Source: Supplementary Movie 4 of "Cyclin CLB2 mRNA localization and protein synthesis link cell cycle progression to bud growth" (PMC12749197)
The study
The authors follow the mRNA and protein of CLB2, a B-type cyclin needed for mitosis, in single Saccharomyces cerevisiae cells. They ask whether where the mRNA sits in the cell matters for the protein and for the cell cycle. They compare wild type with strains lacking She2 or She3, parts of a machinery known to carry ASH1 mRNA into the bud, and with a strain mutated in a predicted She2-binding element of CLB2 mRNA.

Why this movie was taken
It is the she2 deletion member of a set of time-lapses, one per strain, that follow Clb2 protein in living, dividing cells. Clb2 is tagged at its own gene with yeGFP (green). Cdc10-mCherry (magenta) marks the bud neck and is used to time budding and division and to link mother and daughter. Brightfield is grey. Single panel; widefield imaging at 30 °C on agarose, one acquisition every 5 min, printed clock 00:00 to 06:00 hrs. Scale bar 5 µm.

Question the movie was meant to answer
Without She2, where is Clb2 protein in the cell, and how does its signal change between budding and division?

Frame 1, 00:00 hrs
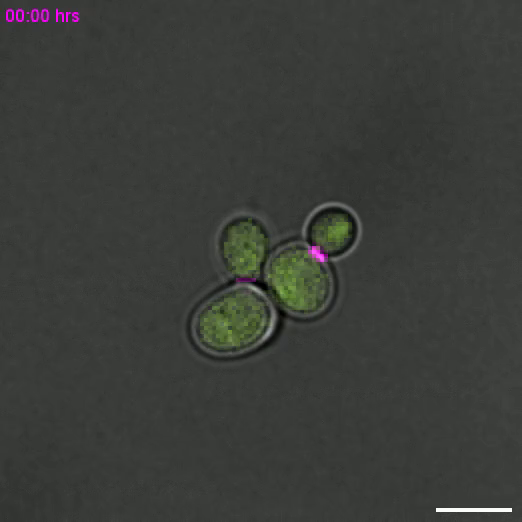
Each budding yeast cell grows a bud that becomes its daughter, and a septin collar containing Cdc10 forms at the neck between them and is rebuilt each cycle. From other work, Clb2 accumulates from about S/G2 as its gene is transcribed, binds Cdk1, collects mainly in the nucleus with smaller pools at the spindle poles and bud neck, and drives mitosis. APC/C, with Cdc20 then Cdh1, destroys it at mitotic exit. She2 normally links certain mRNAs through She3 to the myosin Myo4, which walks along actin into the bud. Deleting She2 should leave CLB2 mRNA without this ride, so the movie asks whether the protein still rises, enters the nucleus and falls on time.

Two mother–bud pairs are at different stages. In one, Cdc10 is strong at the neck and Clb2-yeGFP is concentrated in a patch in the bud, with a weaker, broader signal in the mother. The patch is probably a nucleus that has moved into the bud, suggesting mitosis, though without a DNA marker this is a guess. The other pair has a large bud, a faint, thin Cdc10 line and low, diffuse signal with no clear nuclear focus. It is probably at or just past division, with Clb2 largely degraded and much of the remaining glow possibly autofluorescence.

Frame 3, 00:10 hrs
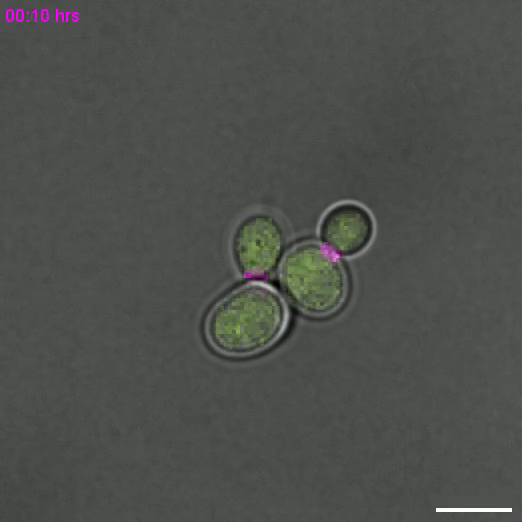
The first pair is probably leaving mitosis: its bud loses most of its concentrated Clb2 patch within five minutes, and by ten minutes the signal is low and diffuse, with no new focus in the mother. Loss this fast suits APC/C-driven destruction of Clb2, which lowers Cdk1 activity so the cell can exit mitosis. If so, She2 is not needed to begin clearing the protein. A nucleus leaving focus could look similar, and the brightening background reduces apparent contrast, so the local loss is firmer than any drop in total Clb2. Cdc10 at this neck is weaker and broader, perhaps because the septin collar is reorganising for cytokinesis, but two separate rings are not resolved.

In the second pair, Clb2 stays low and diffuse. Cdc10 becomes clearer on the bud side as a single band, supporting the earlier reading of a late or completed division. A much fainter pair of Cdc10 spots lies on the mother's side, a little way into her body. It could be the mother's half of a split septin ring, or septins beginning to gather for her next bud; it is too faint here to decide.

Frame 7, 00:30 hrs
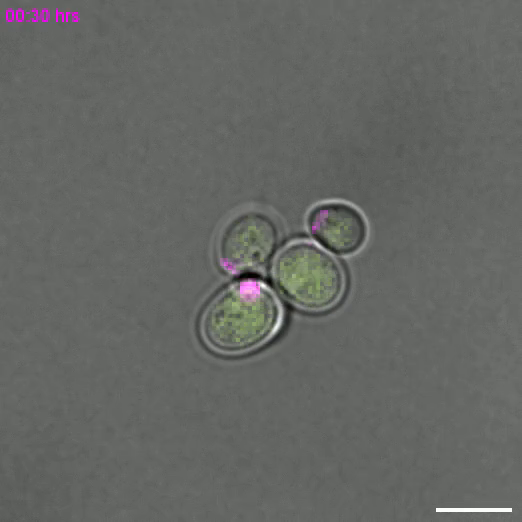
Both pairs finish separating, and one mother begins preparing her next bud. In the first pair, the daughter pivots at the mother's surface between 00:20 and 00:25, carrying most of the visible Cdc10 with it as a fading arc. Enzymes have probably digested the septum, leaving the old septin ring to mark the division site. This separation, about 20 minutes after the Clb2 patch disappeared, strengthens the mitotic-exit reading.

In the second pair, the mother's faint Cdc10 trace strengthens in place and is a bright patch from 00:20, beside her former neck. It is probably a new bud site, placed next to the last one as in haploid axial budding, where Cdc42 recruits septins. Her daughter's old Cdc10 remnant swings away, with no new patch yet.

Clb2 stays low and diffuse everywhere, without nuclear foci. This suits G1, when APC/C-Cdh1 normally keeps it low, so new septin assembly precedes any visible Clb2 rise.

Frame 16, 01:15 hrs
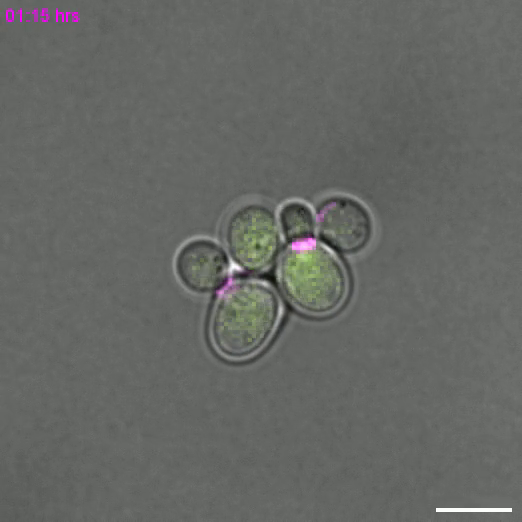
The older mother completes most of a Clb2 cycle without She2. Her bud emerges at the new septin site by 00:35, and Clb2 rises in the mother, concentrating near the neck at 00:45–00:50 while the bud stays dark. This is probably nuclear import as the nucleus approaches the neck. At 01:00 Clb2 occupies both mother and bud, as expected if the nucleus is dividing across the neck. By 01:10 both compartments have dimmed, consistent with APC/C-driven destruction, and Cdc10 has weakened and spread, probably reorganising for cytokinesis.

The other mother follows later: Cdc10 gathers beside her old division site at 00:50, a small bud appears by 01:00, and Clb2 rises in her body by 01:15. Septins again precede the Clb2 rise.

The two earlier daughters differ. Neither shows a bud, but the older mother's daughter roughly doubles her Clb2 signal between 00:50 and 01:15, so she has probably passed Start and may carry a bud out of focus. The other keeps only an old Cdc10 remnant and very low Clb2, suggesting the longer G1 typical of small newborn cells. Clb2 therefore still rises, localises and falls, but subtle changes in amount or timing need wild-type comparison.

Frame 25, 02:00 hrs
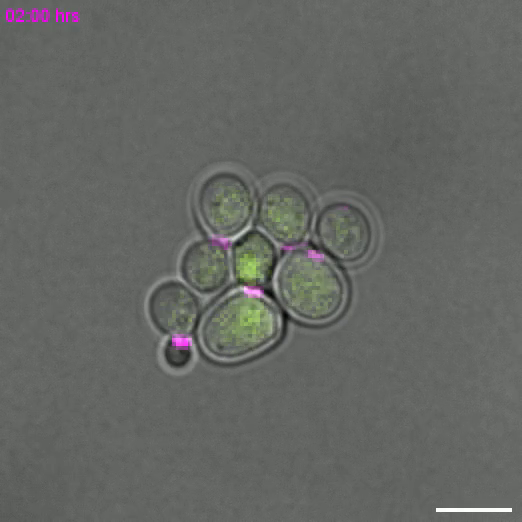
Without She2, several cells take Clb2 through its full rise and fall. In the mother budded by 01:00, Clb2 concentrates beside the neck at 01:30, lies in separate mother and bud masses by 01:40, and dims in both by 01:45, as expected if nuclei separate in anaphase and APC/C then destroys the cyclin. By 02:00 her neck Cdc10 is a faint remnant and a new patch beside it probably marks her next bud site.

The older mother assembles Cdc10 at 01:25, then buds; by 02:00 Clb2 flanks her neck in both compartments, probably early nuclear division. Her newborn daughter has also budded by 01:50, so its G1 was short, with Clb2 still low.

Of the two earlier daughters, the one already raising Clb2 peaks at 01:50 and is low by 02:00, when a sizeable bud joined to her by Cdc10 comes into view, pushing the budded newborn aside. She had probably been budded out of focus. Only the other earlier daughter still appears unbudded.

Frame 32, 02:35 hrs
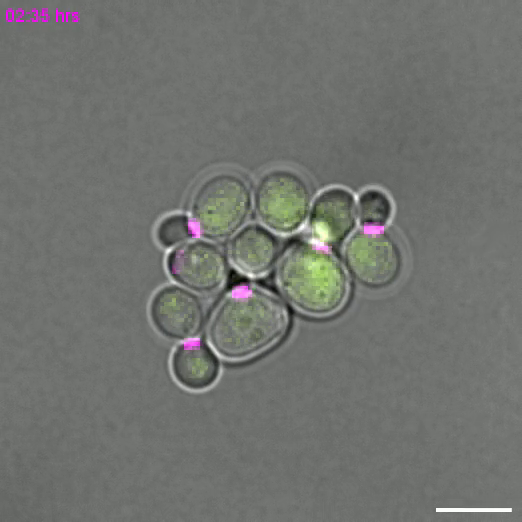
Without She2, Clb2 keeps rising and falling in step with each cell's own bud cycle. The older mother leaves mitosis: her Clb2 dims by 02:05, while her bud keeps a focus until about 02:10. A nucleus slightly out of focus could explain the lag, but APC/C may also act at different speeds on the two sides. Her neck Cdc10 fades, then a bright new patch forms beside it by 02:25.

Her budded daughter carries Clb2 to the neck at 02:20, across it at 02:25, and mainly into the bud by 02:30, then dims by 02:35, probably as the nucleus enters the bud and mitotic exit begins. Bud residence is therefore possible without mRNA transport, since the protein probably follows the nucleus.

The neighbouring mother buds and accumulates strong Clb2, peaking near the neck at 02:30; signal may now be entering her bud, although brightfield glare overlaps it. The last unbudded earlier daughter finally buds at 02:15, after a far longer G1. The upper-left cell of the recently divided pair gathers Cdc10 at 02:15 and buds by 02:25.

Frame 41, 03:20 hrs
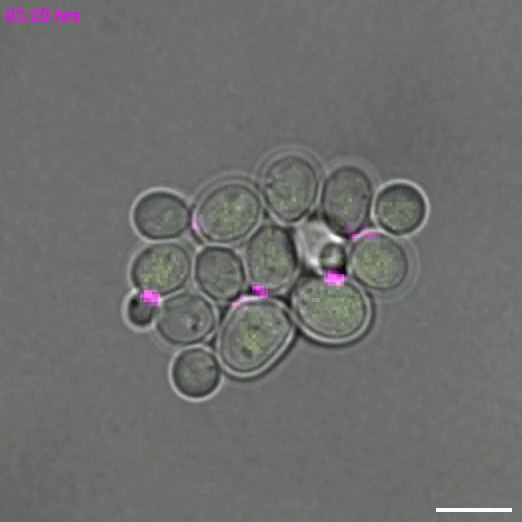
Five budded cells pass through mitosis without She2, ending with Clb2 low. The older mother shows it best. Her new bud is visible by 02:50 and Clb2 peaks near the neck at 03:00. At 03:05 it is stretched across her body, with a small spot just inside the bud, then at 03:10 it sits deep in her body and is gone by 03:20. This is probably an elongating anaphase nucleus, followed by APC/C-driven destruction. Here the mother's focus lasts longest, opposite to her last cycle, which weakens the idea of a fixed mother–bud difference in clearance. Her Clb2 peaks recur about hourly.

The neighbouring mother clears Clb2 by 02:50, rebuilds Cdc10 by 03:05 and rebuds by 03:20. The last daughter to bud and the upper-left cell hold Clb2 in mother and bud at 03:00, then dim. The top cell also loses Clb2, probably with a bud out of focus below.

A Cdc10 patch from 03:00 precedes budding in the left cell; another beside the older mother's neck probably belongs to her previous daughter.

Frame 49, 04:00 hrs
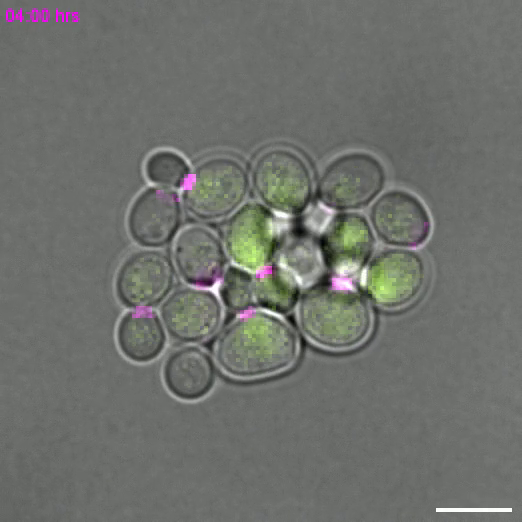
Several mothers are dividing again without She2, each on her own schedule. The left cell runs the clearest cycle: Clb2 rises from 03:25, gathers into a focus in her body at 03:35, occupies mother and bud at 03:45 and is low in both by 03:55. This is probably nuclear accumulation, anaphase and APC/C-driven destruction within about half an hour. Her neck Cdc10 then weakens. The neighbouring mother follows, with Clb2 near the neck at 03:45 and in both compartments at 03:55; by 04:00 she is dim while her bud keeps signal, although glare overlaps its peak.

The older mother assembles new Cdc10 at 03:35, buds by 03:45 and raises Clb2 from 03:55, before her last daughter, which keeps the old remnant, shows a bud. Her earlier daughter buds from the patch noted at 03:20, confirming its owner, and Clb2 concentrates toward that neck at 03:55. The upper-left mother also rebuds by 03:45. The right-hand cell accumulates strong Clb2 without a visible bud, probably hidden out of focus.

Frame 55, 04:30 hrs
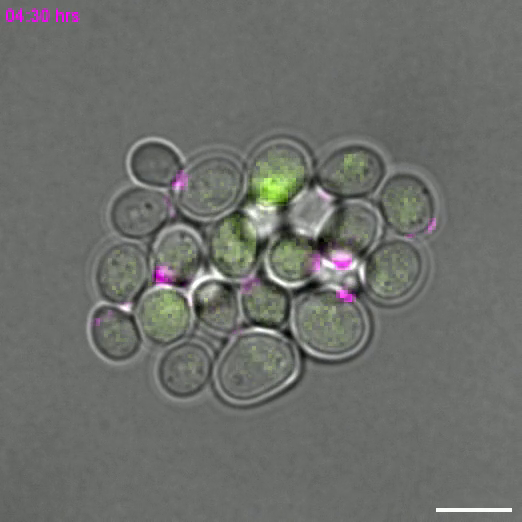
Without She2, three mothers take Clb2 through mitosis almost together. The older mother gathers Clb2 near her neck at 04:05; by 04:15 her bud is bright while her own signal has become faint and broad, and both are low by 04:20, about an hour after her last peak. Her earlier daughter has Clb2 on both sides of the neck, then a focus deep in her body at 04:10, low by 04:20. The upper-left mother has Clb2 at her neck at 04:05, then in her bud at 04:15. These patterns suit nuclear division followed by APC/C-driven destruction, and Cdc10 then weakens at all three necks.

The neighbouring mother's bud clears by about 04:10; her Cdc10 separates by 04:20, and a patch brightens on her side, probably her next bud site. The left cell's daughter separates with an old remnant.

The right-hand cell loses Clb2 by 04:25, after its last signal shrinks to a small focus, while the top cell builds a strong one by 04:25–04:30. Neither shows a bud, so their stages remain uncertain.

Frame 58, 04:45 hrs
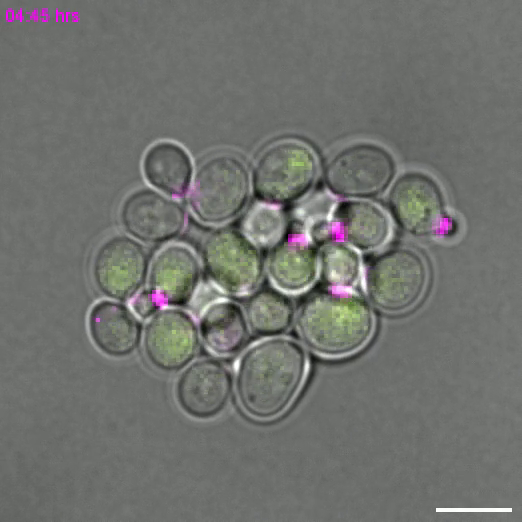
The top cell leaves mitosis without She2. Her Clb2 is brightest on the side facing the colony at 04:30–04:35, draws into a compact focus deeper in her body at 04:40, and is only a dim patch at the far side by 04:45. A smaller cell joined to her by Cdc10 now comes into view, supporting the suspected hidden bud. The focus is therefore probably the mother's nucleus moving away from the neck in anaphase, followed by APC/C-driven destruction of Clb2.

Other cells are starting new cycles. The right-edge cell concentrates Cdc10 at one site and buds there by 04:40, while two central cells show small buds at bright Cdc10 sites by 04:45. The large lower-right mother already has a bud at 04:35, before her Clb2 rises and gathers on the neck side. Septin assembly thus again precedes visible Clb2 accumulation. The upper-left pair's Cdc10 splits between mother and daughter as the daughter pivots, about 25 minutes after Clb2 fell.

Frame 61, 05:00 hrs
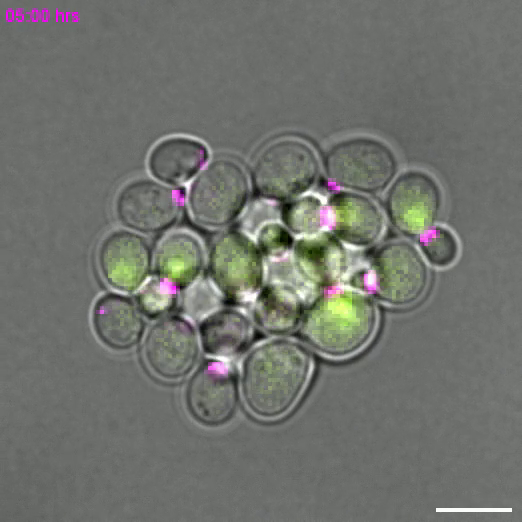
Without She2, several budded cells now build up Clb2 and concentrate it on the neck side of the mother, probably as nuclear cyclin moves toward the neck before anaphase. The large lower-right mother is furthest along: her patch strengthens steadily from 04:50 to 05:00. The right-edge mother follows as her bud enlarges, with a neck-side focus at 05:00 while the bud stays dark. An upper central mother and two left-hand cells also form foci. This retention in mothers does not show a transport defect, because the protein probably follows the undivided nucleus.

The top cell's remaining Clb2 disappears by 04:55, completing the clearance expected at mitotic exit.

Other cells restart the cycle with Clb2 still low and diffuse. Cdc10 builds at a new site in the lower-left cell from 04:50, and a right-hand cell has a small bud at its Cdc10 patch by 05:00. The upper-left mother's second daughter swings away with a Cdc10 remnant. The compact patch left where the cells meet lies on the corner of the first daughter, the cell to their left that divided off more than an hour earlier, and probably marks her own first bud site.

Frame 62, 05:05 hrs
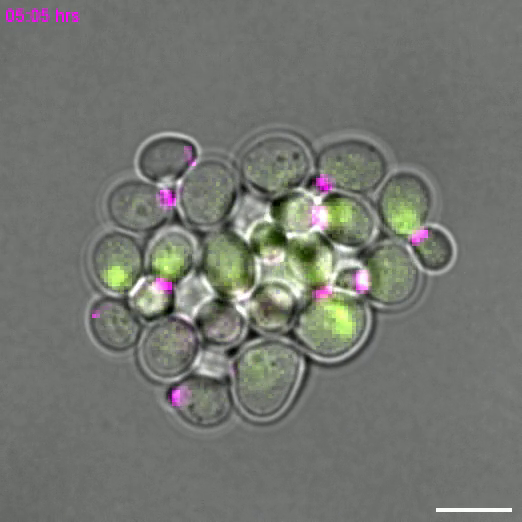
The large lower-right mother probably enters anaphase without She2. Her Clb2, a broad neck-side patch at 05:00, is now a band running from near the neck deep into her body, while signal also strengthens just inside the cell across the Cdc10 collar, probably her bud. A nucleus elongating through the neck would explain both changes, although brightfield glare overlaps the bud signal. Clb2 remains strong, so bulk destruction has not visibly begun.

The other mothers are probably still before anaphase. The far-left cell draws its Clb2 into a tighter focus, whereas the right-edge and upper central mothers keep theirs near the neck. The right-hand cell's young bud enlarges beyond its Cdc10 collar with Clb2 still diffuse.

At the colony's lower edge, a low-Clb2 cell turns abruptly, so that the Cdc10 patch it built since 04:50 now points out of the colony. This is unlikely to be release from a mother, because the cell lost its last neck Cdc10 about two hours earlier and has been a separate, unbudded daughter since. The patch is probably its first bud site, and pressure from its crowded neighbours, or from a bud starting in the tight gap between them, may have pushed it round.

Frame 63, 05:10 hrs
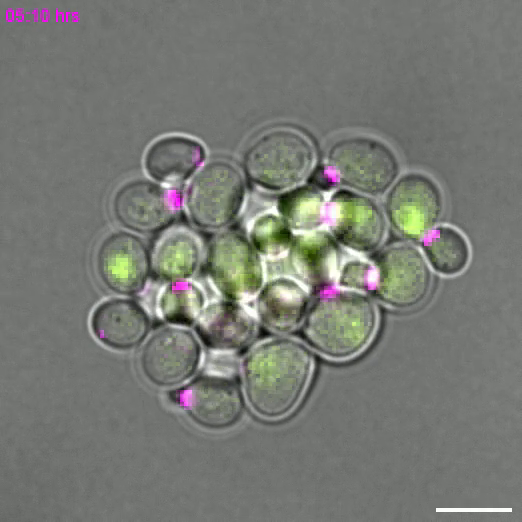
The large lower-right mother probably begins mitotic exit without She2. The Clb2 band across her body at 05:05 is gone by 05:10, leaving weak, scattered signal with a small remnant deep inside. A loss this abrupt, straight after apparent nuclear elongation, suits APC/C-driven destruction. Her Cdc10 collar is still compact, so the fall in Clb2 precedes any visible septin reorganisation. Some signal remains at the far end of her bud, perhaps the daughter nucleus, but glare prevents judging whether clearance there lags.

The upper central mother probably enters anaphase: her focus weakens and shifts away from the neck while Clb2 strengthens in the compartment across the collar. The left-hand cell beside the far-left one may be following, as its focus loosens and faint signal appears across its neck. The right-edge mother still holds hers beside the neck, probably before anaphase.

The low-Clb2 cell at the lower edge now shows a tiny protrusion beyond its Cdc10 patch, supporting a new bud site. The large bottom cell begins gathering Clb2 on one side, without a visible bud.

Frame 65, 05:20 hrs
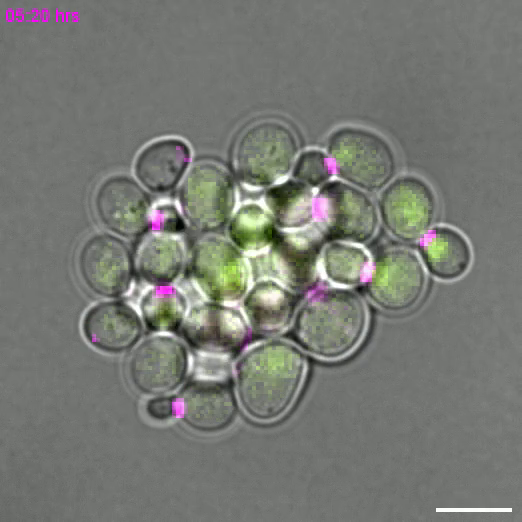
Without She2, several cells leave mitosis while the right-edge mother probably enters anaphase. Her Clb2 broadens at 05:15, then by 05:20 recedes from the neck as a distinct focus appears just inside her previously dim bud, as expected if the nucleus is dividing across the neck.

The far-left cell's focus shrinks and shifts by 05:15 and is gone by 05:20. The upper central mother and her bud also dim, consistent with APC/C-driven destruction. In the left-hand pair, the mother clears while signal persists across the neck, perhaps in the daughter nucleus, though glare there is strong.

The large lower-right mother's bud loses its remaining signal by about 05:15, and her Cdc10 collar weakens and spreads, so septin reorganisation follows Clb2 loss within minutes.

Other cells are still loading Clb2: the right-hand mother gathers it near her neck as her bud enlarges, and a central cell forms a focus on one side. Young buds at the lower edge, upper right and upper left grow with almost no Clb2 inside.

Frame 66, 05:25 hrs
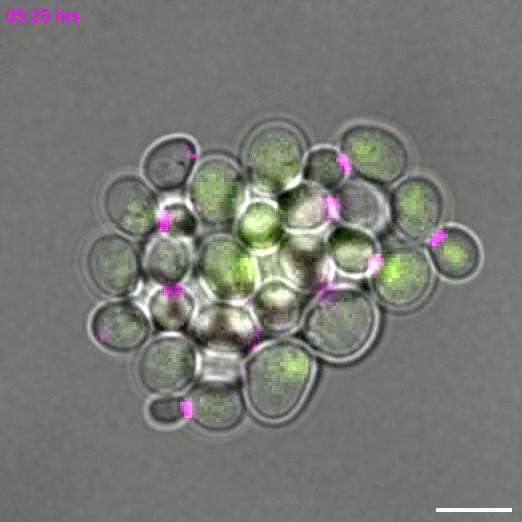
Without She2, the right-edge cell probably carries anaphase further: the Clb2 focus that was just inside her bud at 05:20 now lies near the bud's centre, while the mother keeps a broader patch. This fits a daughter nucleus moving deeper into the bud. Both sides still hold Clb2, so destruction is not yet complete in either.

In the left-hand pair, the signal that persisted across the neck is now gone, and the Cdc10 collar is dimmer and wider. Clearance therefore reached the bud within about five minutes of the mother, with septin reorganisation probably starting. The upper central mother also loses her residual Clb2, although her collar stays bright.

Other cells are still approaching mitosis. The right-hand mother's diffuse Clb2 draws into a focus near her neck, the large bottom cell's broad signal condenses into a compact patch, and the upper-right mother's signal strengthens slightly. The lower-edge bud enlarges with almost no Clb2 in it, so bud growth again precedes visible accumulation.

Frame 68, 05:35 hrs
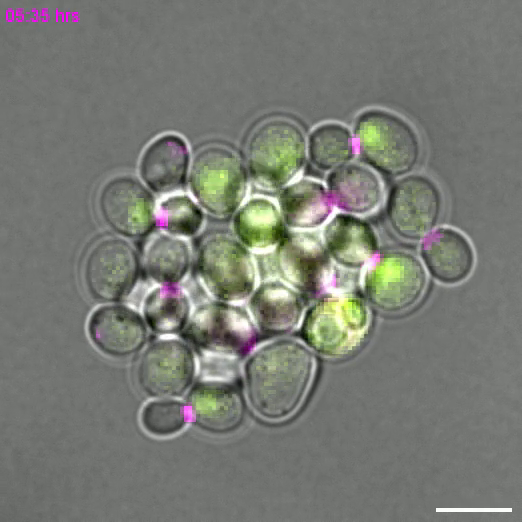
The large lower-right mother probably dies soon after leaving mitosis. Between 05:25 and 05:30 she shrinks, her interior breaks into rounded compartments, perhaps vacuoles, and she becomes bright in the Clb2-yeGFP channel and, more weakly, in the Cdc10-mCherry channel, throughout her body except those compartments. That suits membrane failure and broad autofluorescence, not a sudden return of Clb2. The cause is unclear (light damage or wall rupture during separation are possible), and one death cannot be assigned to She2 loss.

Her neighbours cycle normally. The right-edge mother and bud dim together at 05:30 and are both low by 05:35, as their Cdc10 collar widens and fades, completing the mitotic exit expected after anaphase. The large bottom cell, which is the older mother, loses its patch by 05:30, about an hour and ten minutes after her last Clb2 loss, while a central cell's focus moves inward and then vanishes by 05:35.

Other mothers still load Clb2 on the neck side: the right-hand one most strongly, then the upper-right one and the upper-left mother's first daughter. The upper-left mother herself has a strong focus, with no bud visible. The lower-edge mother joins them, about 20 minutes after her bud appeared, while her bud stays dark.

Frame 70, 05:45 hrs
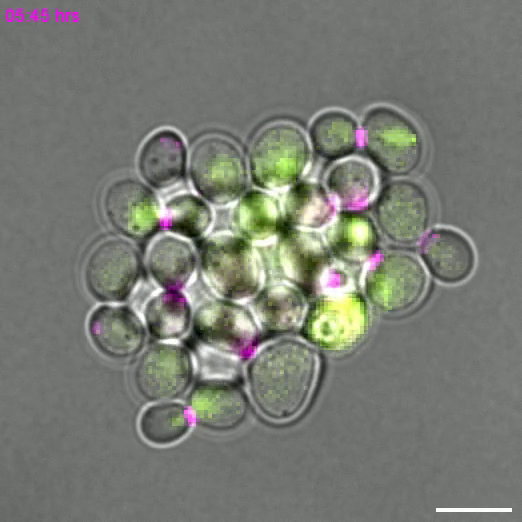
Without She2, three mothers probably divide their nuclei almost together. The right-hand mother's neck-side Clb2 stretches deeper into her body at 05:40; by 05:45 only a weak remnant lies far from the neck while her bud holds a bright focus, although glare overlaps it. Clb2 in the upper-right mother shifts from the neck to a band across her body as signal fills her bud. The lower-edge mother's Clb2 also appears just inside her previously dark bud, about 35 minutes after budding began. All three Cdc10 collars stay compact, so septin reorganisation is not yet visible.

The upper-left mother's first daughter still strengthens her neck-side focus. The upper-left mother's own focus tightens at 05:40, then dims, suggesting mitotic exit, while the top cell concentrates Clb2 on its colony-facing side.

In the left-hand pair, Cdc10 resolves into two parallel bands at 05:40–05:45, one on each side of the division plane, about 20 minutes after Clb2 fell there. This is probably the split septin ring; in other work the mitotic exit network triggers this split, which cytokinesis needs (PMC11035697). The upper central pair's Cdc10 also separates into two patches. The dying cell brightens further in both channels, consistent with spreading autofluorescence.

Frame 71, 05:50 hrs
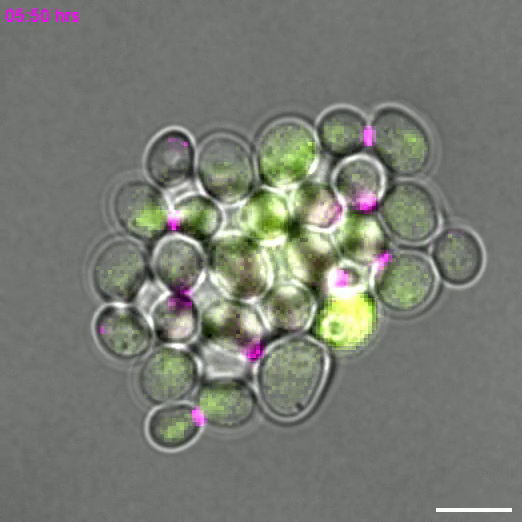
Without She2, the right-hand cell probably completes mitotic exit. The bright focus in her bud and the weak remnant in her body both disappear, within five minutes of probable nuclear division, as APC/C-driven destruction would produce. The upper-right mother follows: her Clb2 band fades to a small, dim spot deep inside, and her bud holds only diffuse signal. Both Cdc10 collars remain compact, so Clb2 again falls before visible septin reorganisation.

The lower-edge cell is slightly behind. Her bud's Clb2 has moved from just inside the neck to its centre while the mother's becomes weaker and broader, probably as the daughter nucleus moves deeper. The upper-left mother's first daughter keeps neck-side Clb2, but signal now strengthens just inside her bud, perhaps early anaphase, although glare contributes. The top cell's focus spreads into a band, possibly an elongating nucleus.

The right-edge daughter turns against her mother as her faint Cdc10 remnant shifts and dims, suggesting separation about 20 minutes after Clb2 loss.

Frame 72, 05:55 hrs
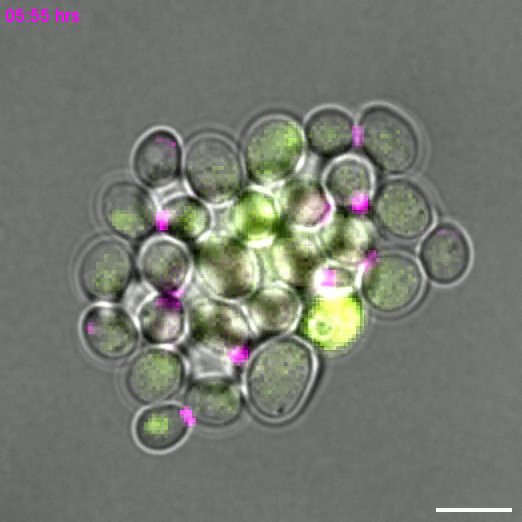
Without She2, the upper-left mother's first daughter now probably completes anaphase. Her mother-side Clb2 pulls back from the neck as a smaller, weaker patch, while a distinct focus sits well inside her bud, as expected if two nuclei have separated across the neck. This supports the early anaphase reading at 05:50. The lower-edge cell is further along: Clb2 in her mother falls to a low, diffuse level, while her bud keeps a compact, bright focus that has moved away from the neck. APC/C may clear the mother side first here, but the mother's nucleus leaving focus could also contribute.

The top cell's band gives way to a patch on the side facing away from the colony, probably her nucleus drawing back as in her last cycle, although no neck is visible.

The upper-right mother loses her last Clb2 spot, and both her Cdc10 collar and the right-hand cell's now weaken, so septin reorganisation probably begins within about five to ten minutes of Clb2 loss.

